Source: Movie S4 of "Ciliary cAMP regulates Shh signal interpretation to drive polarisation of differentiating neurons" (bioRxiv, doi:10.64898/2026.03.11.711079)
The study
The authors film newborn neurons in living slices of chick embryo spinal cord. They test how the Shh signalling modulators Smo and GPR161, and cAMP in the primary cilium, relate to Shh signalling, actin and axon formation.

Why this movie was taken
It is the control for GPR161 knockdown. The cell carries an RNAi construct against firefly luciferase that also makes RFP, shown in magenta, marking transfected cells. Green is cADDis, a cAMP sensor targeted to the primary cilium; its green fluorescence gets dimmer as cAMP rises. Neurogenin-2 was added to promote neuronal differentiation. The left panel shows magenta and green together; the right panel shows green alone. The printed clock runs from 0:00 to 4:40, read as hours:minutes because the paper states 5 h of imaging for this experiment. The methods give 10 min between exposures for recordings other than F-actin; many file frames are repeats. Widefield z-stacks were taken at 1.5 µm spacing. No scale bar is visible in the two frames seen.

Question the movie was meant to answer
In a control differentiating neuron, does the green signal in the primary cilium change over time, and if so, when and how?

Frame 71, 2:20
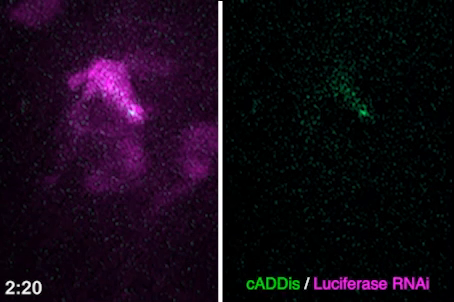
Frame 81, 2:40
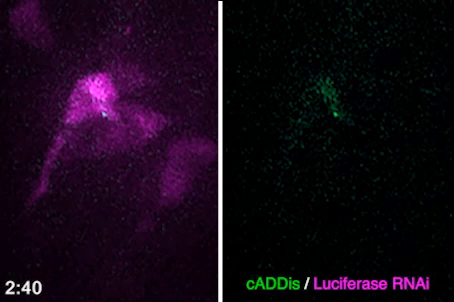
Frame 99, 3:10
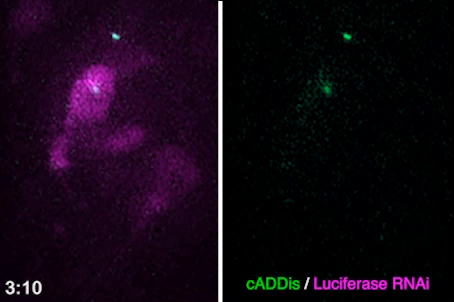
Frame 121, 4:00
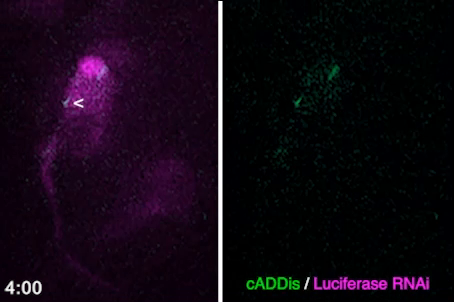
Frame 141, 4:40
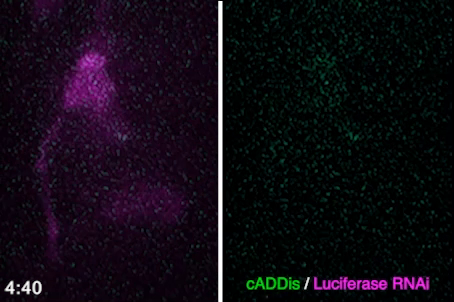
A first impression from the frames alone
The cilium travels one way around the soma, the long way, to reach the base of the axon candidate. Seen: the cilium starts on the soma flank away from the process at 2:40. It climbs that flank at 2:50-3:00, passes near the pole opposite the process at 3:10-3:20, goes down the other flank at 3:30-4:00 and reaches the process base at 4:10. The notes call part of this a reversal, but relative to the soma centre the angular direction stays the same over about 90 min, and the short route along the soma base is not taken. The process stays on the same side throughout, so whole-cell rotation does not easily explain it. Established: the cilium is anchored by the mother centriole. Inference: the centrosome may be carried around the nucleus, or the nucleus and cortex may turn, bringing the centrosome to an axon site that already exists. The axon would then be chosen first and the centrosome would follow.

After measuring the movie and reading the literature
Cilium crosses cell body to a process base
In one newborn chick spinal neuron, the cilium is pulled into the cell body, crosses it in projection and is seen at the base of a process that was already there; the claimed long one-way trip around the cell cannot be established from this two-dimensional movie.

The tests this claim needs, depth, centrosome, nucleus and axon markers, cannot be run on this movie. What follows is one cell in projection; the full trip appears in 0 of 5 other movies opened.

A newborn spinal neuron withdraws its apical process, carrying a rebuilt cilium at the tip, and later grows an axon. Here the cilium starts on the limb away from a lower-left process and is seen at that process's base at 4:10 and 4:20. The spot stands 6.5 to 20 standard deviations above the rest of the soma at 10 of 10 time points. Its projected angle turns 281 to 292 degrees across three masks, with one small backward step in two of them.

'Around the soma' is not what the pixels show. The first 50 degrees occur as the cilium-bearing limb disappears into the rounding soma. The cilium then crosses the face of the cell, 6 pixels from the centroid at 3:10 and 10 at 3:20, never nearing the opposite pole. A centroid error of 4 pixels keeps the long-way sense in 88% of draws, 10 pixels in only 55%. The arrival step is the largest, 31 pixels, and follows two time points with a second rod over the soma. Both are seen together, so a track swap is unlikely but not excluded.

The process is visible from about 2:20-2:40, some 90 minutes before the cilium reaches it. In Movie S1 a lower-left process also precedes the cilium's entry, but it shortens and reappears, the cilium's path has backward steps near the centroid, and signal is lost mid-soma. In S6 the cilium stays on its entry flank. So 'axon chosen first' is not shown: the process may not be the axon, and the paper says cilium entry precedes axon initiation in 10/10 cells.

Fig. 2B shows this cell without the arrival and places the cilium high in the soma at 4:40, with almost no signal. Fig. 1 has axon-bearing cells with the cilium far from or near the axon base. The supplementary figure pages were not viewed. 

Nearest known work: centrosomes move to the dominant process in cortical neurons and stay apical in fish retina while the axon grows opposite. What is left as new is one chick spinal neuron. My reading, about 60%, is retraction followed by relocation across the soma to an existing process. Its cause, and any circling or rolling, are untested.

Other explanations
1. Directed long-way circling around the nucleus. For: net +283 deg; from 2:50 the track passes above the centroid whereas a straight chord passes about 5 px below it. Against: the sense hinges on 6-10 px offsets, the first part is limb withdrawal, 0 of 5 other movies show the whole trip. About 15%.
2. Soma rolling, or change of shape and focus, with the process anchored. For: V-shaped to round to conical soma; neighbours change focus. Rolling about the process axis would carry a surface cilium across the face while the process stays put. Against: no rotation marker shows it. About 17%.
3. Track switch to another cilium. For: a second spot at the top (3:10) becomes a rod over the soma at 3:50-4:00, and the next step is 31 px. Against: both are seen together at 3:10-4:00, and the authors' arrow stays on the left one. About 7%.
4. Noise or display artefact. Against: z of at least 6.5. Under 1%.

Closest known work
Nearest: PMC4389351 (opened, passages; review of Sakakibara et al. 2014, which I did not open): in multipolar cortical neurons the centrosome moves toward the dominant growing process and lies at the base of the initiating axon, judged passive. Same idea as 'process first, centrosome follows'. Differs: mouse cortex, centrosome marker. Left as new: one chick spinal neuron in which a cilium, after entering from the retracting side, is seen at a process base.
PMC7252506 (opened, passages; chick neural tube): an Arl13b+ particle stays at the tip of the withdrawing process and is closely associated with the cell body as axonogenesis starts. Same: cell type, transit to soma. Differs: no route to the axon base in the passages read.
PMC3728923 (opened, passages; review): centrosome position at, or opposite, the axon depends on neuron type.
PMC1636330 (opened, passages): fish retina; the centrosome stays on the retracting tip while the axon grows opposite (20/20 cells). Differs: no later move to the axon base in the passages read.
PMC3087191 (opened, passages): mobile centrosomes in cultured or laminin-deprived retinal neurons. PMC5653239: abstract only.

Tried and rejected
Noise: rejected by spot z scores. Mask choice: three thresholds, same net turn. Centroid error: not rejected; it weakens the long-way claim. Track swap: unlikely, not excluded. S1 as a repeat: angles 33, 53, 32, 27, 66, 60, 152 deg (frames 136-166) include backward steps of 21, 5 and 6 deg, and the cilium is 4.5-9 px from the centroid at frames 156-166, so its sense is no firmer than in S4; frames 171-181 are noise (peaks 31-48 against 174-203 before) and were not used. S5, S6, S7, S17 judged by eye. First plotting script failed at the last frame after printing its peaks; rerun.

